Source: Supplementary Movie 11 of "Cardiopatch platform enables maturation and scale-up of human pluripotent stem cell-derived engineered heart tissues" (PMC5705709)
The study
The authors grow patches of heart muscle from human pluripotent stem cell-derived cardiomyocytes, test them in culture, and implant them in mice and on the outer surface of nude rat hearts. Three weeks after implantation, rat hearts are removed, perfused and mapped optically.

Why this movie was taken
It belongs to the test of vulnerability to arrhythmia. Patch-implanted and age-matched unoperated control hearts received 1 s bursts of pacing (2 to 20 Hz) at the base of the ventricle. The voltage dye di-4-ANEPPS reports membrane potential; blebbistatin stops contraction. Blue to red runs from rest to the peak of the action potential, over a grayscale image of the heart. Example recordings are shown with on-screen labels; the first is labelled "Sinus Rhythm". Which examples come from patch-implanted or control hearts is not stated. Mapping was at 500 Hz and 150 µm resolution. A clock in seconds is printed (0.000 in the first frame, 0.750 in the last); it may restart with each example. No scale bar is stated.

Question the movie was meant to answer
What patterns of electrical activity spread over the heart surface after burst pacing?

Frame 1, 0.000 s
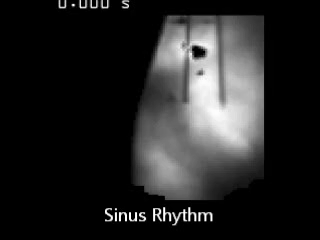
The ventricle of a perfused rat heart is between beats here: no part of the visible epicardium carries a depolarisation signal, only the grayscale anatomy. That fits diastole, with the ventricular myocytes polarised near their resting potential, held there largely by inward-rectifier K⁺ current. The gray shading is background tissue brightness and says nothing about voltage.

In normal sinus rhythm, the sinoatrial node fires spontaneously, the impulse is delayed at the AV node, and the His-Purkinje network delivers it quickly to the inner ventricular wall. Na⁺ current then drives each myocyte's upstroke, and gap junctions pass it from cell to cell. Because Purkinje fibres excite many sites almost together, breakthrough at the outer surface is usually broad and fast. Di-4-ANEPPS in the membranes will report that wave, while blebbistatin uncouples excitation from contraction, so the tissue should stay still.

The two thin parallel shafts lying over the heart are probably electrodes, perhaps for pacing at the base. The experiment asks whether rapid bursts can break orderly waves into re-entry, which needs slowed conduction or uneven recovery; a poorly coupled graft or scar could supply either. This example, labelled "Sinus Rhythm", shows the heart's own rhythm; the frame does not reveal whether it carries a patch.

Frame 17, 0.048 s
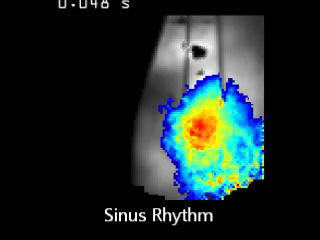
The ventricle has begun its beat: the impulse has reached the outer surface and is spreading. The visible epicardium stayed at rest through 0.042 s, yet by 0.048 s di-4-ANEPPS reports depolarisation across much of the mid-ventricle and toward the presumed apex. Myocytes in one central patch are nearest their action potential peak, while those around it are earlier in the upstroke and the base and one flank are still polarised.

So large an area activating within about 6 ms favours Purkinje-fed excitation of the inner wall, with the wave crossing the wall and arriving over a broad front. The central patch is probably the earliest breakthrough. Local Na⁺ current and gap-junction coupling should now carry the front outward into resting tissue. Because the presumed base is still quiet, the beat does not look launched from there, consistent with the sinus label.

The speckled peaks near the apex lie in dim tissue and are probably noise, not extra foci.

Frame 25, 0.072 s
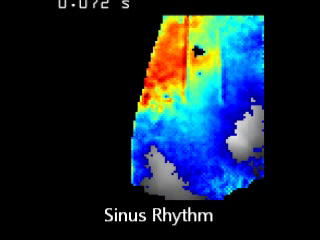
The ventricle is finishing a single activation sweep and repolarising behind it. The wave spread from the central patch to most of the surface by 0.054 s, its peak lay around the shafts by 0.060 s, and the basal flank, still low at 0.054 s, is near peak from 0.066 to 0.072 s. Gap-junction conduction, perhaps with later Purkinje breakthroughs, probably set this order.

The central patch has fallen from near peak to a low level in about 18 ms, and pockets on the opposite flank and toward the apex are back at rest. Such quick early repolarisation fits rat epicardium, where a large transient outward K⁺ current (I_to) keeps the action potential shorter than in the inner wall [PMC2862027].

The opposite flank was only beginning its upstroke at 0.048 s: it rose steeply to near peak by 0.054 s before falling. The central patch was therefore the most advanced tissue on view, which supports reading it as the earliest visible breakthrough. Nothing re-excites recovered tissue so far. The signal steps along the shafts are probably optical, not conduction block.

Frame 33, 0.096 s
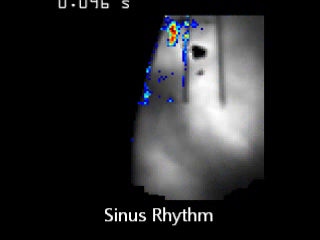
The ventricle is completing its repolarisation, and recovery follows roughly the order of activation. By 0.084 s the apex, mid-ventricle and opposite flank had dropped below the displayed voltage range, leaving the late-activated basal flank depolarised; by 0.096 s most of that flank has recovered too. Mid-ventricular myocytes therefore went from near peak to near rest in about 36 ms. In rat ventricle generally, I_to and other K⁺ currents drive this rapid fall, and inward-rectifier current finishes it, though a low late plateau could be hidden below the display cutoff.

One small basal spot remains near peak while its neighbours recover. Coupled myocytes would normally smooth so steep a gradient, so weak or scattered signal is the likeliest cause; slowly repolarising or poorly coupled tissue is possible, but the frame cannot identify a graft. The spot launches no wave into the recovered tissue, so this beat ends without visible re-entry.

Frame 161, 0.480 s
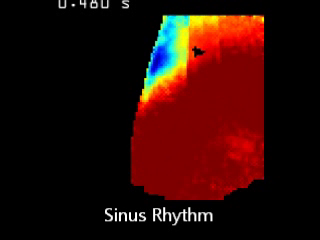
The ventricle is firing another beat after a long rest, and the wave sweeps from the presumed apex and mid-ventricle toward the base. Once the lingering basal spot had faded, the whole visible surface stayed polarised until 0.462 s, so no ventricular beat came between. The two activations are about 0.42 s apart, roughly 2.4 beats per second, slower than the 4.1 ± 1 Hz sinus rate reported in excised, blebbistatin-treated rat hearts [PMC3984226]. A pacemaker still suppressed after burst pacing could explain this, but that is a guess.

By 0.468 s a coherent, rounded front had depolarised the apex and lower mid-ventricle, and 12 ms later nearly the whole surface is at peak; only the basal flank remains early in its upstroke. That flank was also last in the first beat, so the heart appears to reuse a route, as expected if Purkinje fibres excite the apical and mid-ventricular wall first and gap junctions carry the impulse baseward.

Mid-ventricular myocytes are still at peak 12 ms after they first appear, when those of the first beat had already fallen by about 40%. Display scaling or a longer action potential after the long rest could explain the difference. I see no re-entry.

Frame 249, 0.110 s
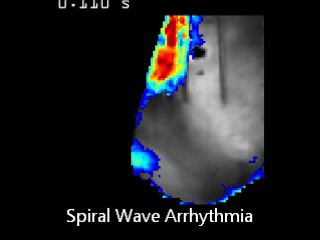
The ventricle is now being driven by re-entry: a wave circles the surface and returns to re-excite tissue that has recovered. In this example, labelled "Spiral Wave Arrhythmia" and apparently from the same heart, a strip along the visible edge of one flank is already active at 0.002 s, and the basal flank beside it is near peak by 0.014 s. Excitation crosses beneath the shafts to the opposite side by 0.032–0.038 s, reaches the apex and lower flank by 0.044–0.056 s, then narrows to a weak strip that climbs the flank edge from 0.068 to 0.092 s and joins the basal flank, which fires again by 0.098 s. That flank activated last in sinus rhythm; here it restarts the turn. One lap takes about 91 ms, roughly 11 Hz.

The wave probably pivots near the mid-flank, where the climb is slow and runs along the visible edge, so part of the circuit may lie out of view. That delay lets K⁺ currents restore resting potential and Na⁺ channels recover, leaving excitable tissue ahead. A one-way block during burst pacing probably began it. Repeated basal pacing could mimic the rate, but the visible strip linking the lower flank to the basal restart favours re-entry. No graft's role can be judged.

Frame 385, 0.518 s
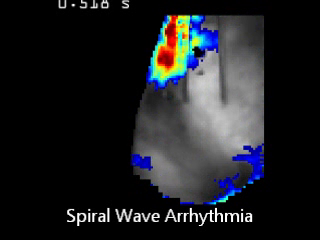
The ventricle is still in the same organised tachycardia after roughly 400 ms, neither stopping nor breaking into fibrillation, but its turns differ. The basal flank fires near 0.21, 0.30, 0.42 and 0.50 s, so laps alternate between about 113 and 90 ms. A stable order, from basal flank to opposite side to apex and lower flank, implies that myocytes ahead of each wave have regained enough Na⁺ channel availability to fire.

The clearest rotation comes early. From 0.146 to 0.164 s the wave swings into the whole flank, then lingers along its edge and climbs into the basal flank by 0.212–0.218 s, closing a visible loop. On the next turn it curls around a small unexcited pocket in the mid-flank at 0.248 s and fills it by 0.260 s. This pocket is the likely pivot, where tissue is refractory or the curved front supplies too little current; it fires strongly in other turns, so it is not dead tissue.

From about 0.30 s the link is lost from view. The visible surface is almost entirely polarised from 0.404 to 0.410 s before the basal flank restarts, and in the latest lap the mid-flank hardly depolarises and the lower flank fades by 0.50 s. The return has probably moved out of view or into the wall; a basal focus is possible for these later beats.

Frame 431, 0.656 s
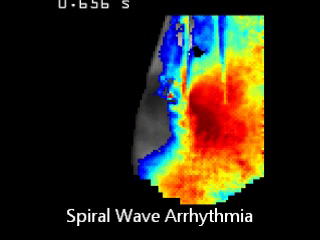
The ventricle keeps its tachycardia and its long-short rhythm: the basal flank fires near 0.503 s and next near 0.617 s, a lap of about 113 ms after one of about 87 ms. In the newest lap excitation crosses beneath the shafts by 0.632 s, fills the opposite side by 0.644 s and reaches the apex by 0.650–0.656 s. There the front hooks into the lower flank, while its mid-flank border has hardly advanced in the last 6 ms. Myocytes there are probably still partly refractory, or receive too little gap-junction current from a front running alongside them.

That border is not lasting block. In the preceding lap the mid-to-lower flank fired late, about 58 ms after the basal flank, peaking near 0.572 s. This time the lower flank is starting only about 38 ms after it. Slower crossing after the shorter cycle fits incomplete recovery of Na⁺ channels along that limb, which would itself lengthen the following lap if the wave is circulating.

The late flank excitation then faded, and almost the whole visible surface was polarised from 0.596 to 0.608 s. This lap therefore shows no closed circuit on the surface; a hidden return path is still likely, though a basal focus remains possible. The varying interval weakens the case for fixed-rate pacing.

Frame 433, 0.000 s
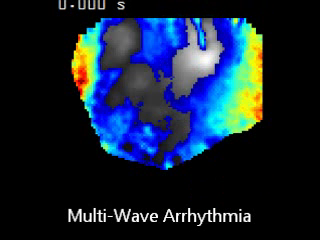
This is a new example, labelled "Multi-Wave Arrhythmia", and its different outline suggests another heart or view, so it does not continue the previous tachycardia. The ventricle carries depolarisation in two separate places at once: both flanks are depolarised, one near peak in a narrow strip and the other across a broad gradient. Between them, the myocytes sit at low levels or at rest, in irregular pockets rather than behind one smooth front.

Such patchy recovery would favour multiple waves. Myocytes that are not fully repolarised have fewer available Na⁺ channels, so a wave can slow, block or split there while neighbouring recovered cells still conduct. Rapid bursts probably created or exposed this unevenness.

One frame cannot separate upstroke from repolarisation or give direction: the two flanks could be tails of an earlier activation, separate waves, or one wave wrapping around the unseen side. The bright central area is background tissue brightness and does not identify a patch.

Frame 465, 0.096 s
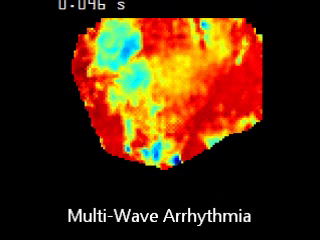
The ventricle recovers from one activation and is then re-excited in a fast sweep. The flank beside the two rounded regions repolarises by 0.042 s, the far flank more slowly, leaving a residue at its margin, and about nine-tenths of the surface is polarised from 0.042 to 0.066 s. The two flank signals were therefore mostly repolarising tails, not evidence of two separate waves.

The flank beside the rounded regions fires first, from 0.060–0.066 s, and its front crosses toward the centre by 0.078 s. The lower edge of the far side starts by about 0.072 s, the two areas join by 0.084 s with only the apex at rest, and 12 ms later the apex is largely depolarised. Two fronts probably entered from the margins or through the wall and converged, with the preceding rest having let Na⁺ channels recover. Where they meet, they should annihilate in refractory tissue.

The two rounded regions fired early with their flank, by 0.072–0.078 s, and are already falling while most of the surface is at peak. Their intermediate level now is therefore at least partly early repolarisation; overlying tissue could also reduce the dye signal, so I cannot call them grafts. Neither multiple wavelets nor re-entry is demonstrated yet.

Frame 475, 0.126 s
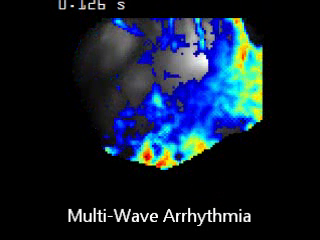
The ventricle is repolarising after its sweep, and recovery is staggered, broadly in the order of activation. The upper rounded region drops first, falling below the displayed range by 0.108 s while most of the surface is still depolarised. The flank beside it follows by 0.114 s, then the lower rounded region by 0.120 s and parts of the centre by 0.126 s. The opposite flank and apex, activated later, remain partly depolarised. Conduction delay probably explains much of this order, alongside regional differences in K⁺ currents such as I_to.

The upper region fired with its flank near 0.072 s yet recovers slightly before it and across a sharp border, which weak dye signal alone explains less well. It may have somewhat shorter action potentials or be a separate structure such as an atrial appendage; a graft cannot be identified.

Recovered myocytes now lie beside tissue that is probably still refractory, so a new impulse could travel through one and block at the other. No such impulse appears. A few apical spots rise late, but in dim tissue this may be noise.

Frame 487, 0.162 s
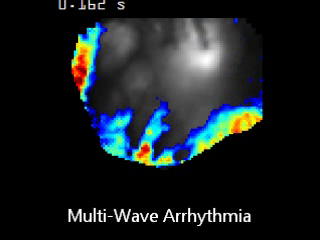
The ventricle is firing again before its last activation has cleared, and now from separate places, the first good support here for the multi-wave label. As the central and upper opposite flank finish repolarising, a pocket by the lower edge that had already recovered depolarises from about 0.144 s, and its wave runs along that edge toward the apex. It hardly climbs the flank, whose myocytes recovered last and so probably still lack available Na⁺ channels.

The other flank starts at 0.144 s and nears its peak by 0.162 s, with resting tissue between it and the lower-edge wave. Its front stays narrow, and the centre remains unexcited despite recovering early; residual refractoriness or weak current from small, curved fronts could explain this.

I would correct my view of the apical spots as possible noise: they persisted and grew into branching tongues, suggesting slow, uneven conduction. The waves may join on the unseen side, so independent wavelets and closed re-entry remain unproven.

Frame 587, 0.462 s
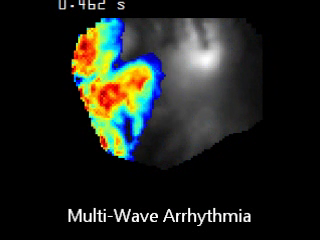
The ventricle is still in a fast arrhythmia 300 ms later, but each wave now excites only part of the visible surface. Excitation entered from the base and descended toward the centre from 0.180 to 0.216 s; the flank beside the rounded regions and the lower edge were again active together near 0.252 s, and tissue around the shafts peaked near 0.29 s. None of these waves covered much more than half the surface.

The whole visible surface then fell silent from 0.330 to 0.354 s, yet the arrhythmia resumed: the lower edge fired at 0.360 s, detached islands appeared across the opposite side by 0.378 s, probably breakthroughs from waves within the wall, and excitation peaked around the shafts by 0.390–0.402 s. Something out of view or within the wall, re-entrant or focal, must have carried it through the pause.

The lower-edge wave moved inward at 0.366–0.384 s but did not invade the neighbouring far flank, silent since about 0.216 s. After so long a rest simple refractoriness is unlikely; too little current from a small front, or reduced excitability, fits better.

The flank beside the rounded regions fired from 0.426 s, and its wave has spread into recovered tissue toward the centre and apex. It advances less across the upper rounded region, leaving a notch where myocytes may be less excitable or more weakly coupled, while the lower rounded region nears peak. No closed circuit is shown.

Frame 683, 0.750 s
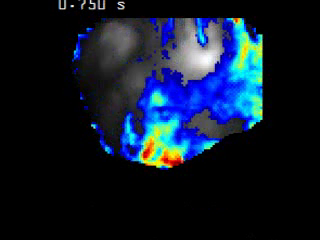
The ventricle is still in multi-wave arrhythmia, but its waves again capture nearly the whole surface, along changing routes. The flank wave crossed the centre by 0.480 s, when the lower edge also fired, and together they covered about three-quarters of the surface by 0.498 s. Near 0.576–0.588 s excitation started instead at the lower edge, far flank and base and swept the opposite way, reaching the flank beside the rounded regions last, by 0.600–0.606 s.

After a lull that left most of the surface polarised, the lower edge fires by 0.678 s and the base and flank beside the rounded regions by 0.690–0.696 s. They merge in the centre at 0.702–0.708 s, leaving the apex late. No wave emerges afterwards, as expected if the fronts annihilate in refractory tissue. The same two areas converged near 0.084 s, but there the flank led; entry sites recur while their order changes, probably through breakthroughs or unseen circuits. These three activations are about 105–115 ms apart.

The upper rounded region again recovers early, but it also fired with its flank, so shorter action potentials need not be the whole explanation. At 0.750 s the apex, activated last, remains depolarised beside recovered flank tissue. That dispersion could block the next wave, but the movie ends without showing whether the arrhythmia stops.

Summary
Rat ventricle conducts as an electrical network: Na⁺ current drives each upstroke, gap junctions pass it on, and K⁺ currents restore rest before the next wave. In sinus rhythm, two beats about 0.42 s apart spread from the mid-ventricle and apex, reached the basal flank last, and were separated by complete surface rest. That is slow beside the 4.1 ± 1 Hz reported for excised, blebbistatin-treated rat hearts [PMC3984226].

In the spiral-wave example, seven activations recurred about every 100 ms, moving from basal flank to opposite side, apex and lower flank, with laps alternating between about 90 and 113 ms. The early turns climbed the flank edge back to the base; later turns lost that visible link.

In the multi-wave example, activation also recurred roughly every 100 ms, but its extent changed: nearly the whole surface near 0.10 s, about half near 0.20, 0.29 and 0.39 s, silence at 0.330–0.354 s, then nearly the whole surface again near 0.61 and 0.71 s. Both arrhythmias were still running when their recordings ended, although the authors' caption calls the spiral-wave outcome unsustained and the multi-wave one sustained and fibrillatory.

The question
The movie answers it for three examples. Sinus beats (0.048–0.096 and 0.468–0.480 s) cross the surface once and stop; the caption describes this as a return to sinus rhythm after the burst. The spiral-wave example repeats an ordered route. Re-entry is visible as a nearly closed surface loop at 0.014–0.098 s and 0.110–0.218 s, and as a wave curling around a mid-flank pocket at 0.248–0.260 s. The quiet surface at 0.404–0.410 and 0.602–0.608 s means that later laps returned out of view or began at a basal focus. In the multi-wave example, separate regions fire together at 0.144–0.162 and 0.252–0.264 s, scattered islands appear at 0.378–0.384 s, and sweep direction changes between 0.066–0.084 and 0.576–0.606 s.

The pacing burst, arrhythmia onset and termination are not visible. Without group labels or counts, the movie cannot show whether patches alter vulnerability. In another rat study, epicardial patches were separated by scar and not electrically coupled to the host [PMC4498815], so a patch need not take part in such waves.

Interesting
First, the spiral-wave tachycardia alternates. Basal intervals run 91, 113, 93, 113, 87, 113 ms, and travel from basal to lower flank takes about 53–59 ms after the short intervals but 38 ms after the long ones, while the lower-flank-to-base return stays near 49–61 ms. This suggests conduction slowing from incomplete Na⁺ channel recovery, and the basal beat following the flank favours a circuit over a fixed-rate focus. Action potential durations do not alternate consistently across the surface. Confidence is moderate: seven beats, 6 ms sampling and a clipped display. Longer mapping and resetting stimuli would test it.

Second, in the multi-wave example, the far flank stayed silent from about 0.22 to 0.48 s while its neighbouring lower edge fired near 0.25 and 0.36 s. By 0.36 s it had rested about 140 ms, so weak local current, reduced excitability or a shifted wave path is likelier than refractoriness. Confidence is moderate. Conduction maps and local stimuli could separate these.

Third, nearly the same apical late-recovery pattern appears at 0.126 and 0.750 s, with a weaker match near 0.52 s, although wave timing and direction vary. Fixed tissue differences may guide the waves; chance realignment is possible. Confidence is low to moderate. Panoramic mapping, paced repolarisation maps and matched histology for fibrosis, connexin 43 and graft position would test it.

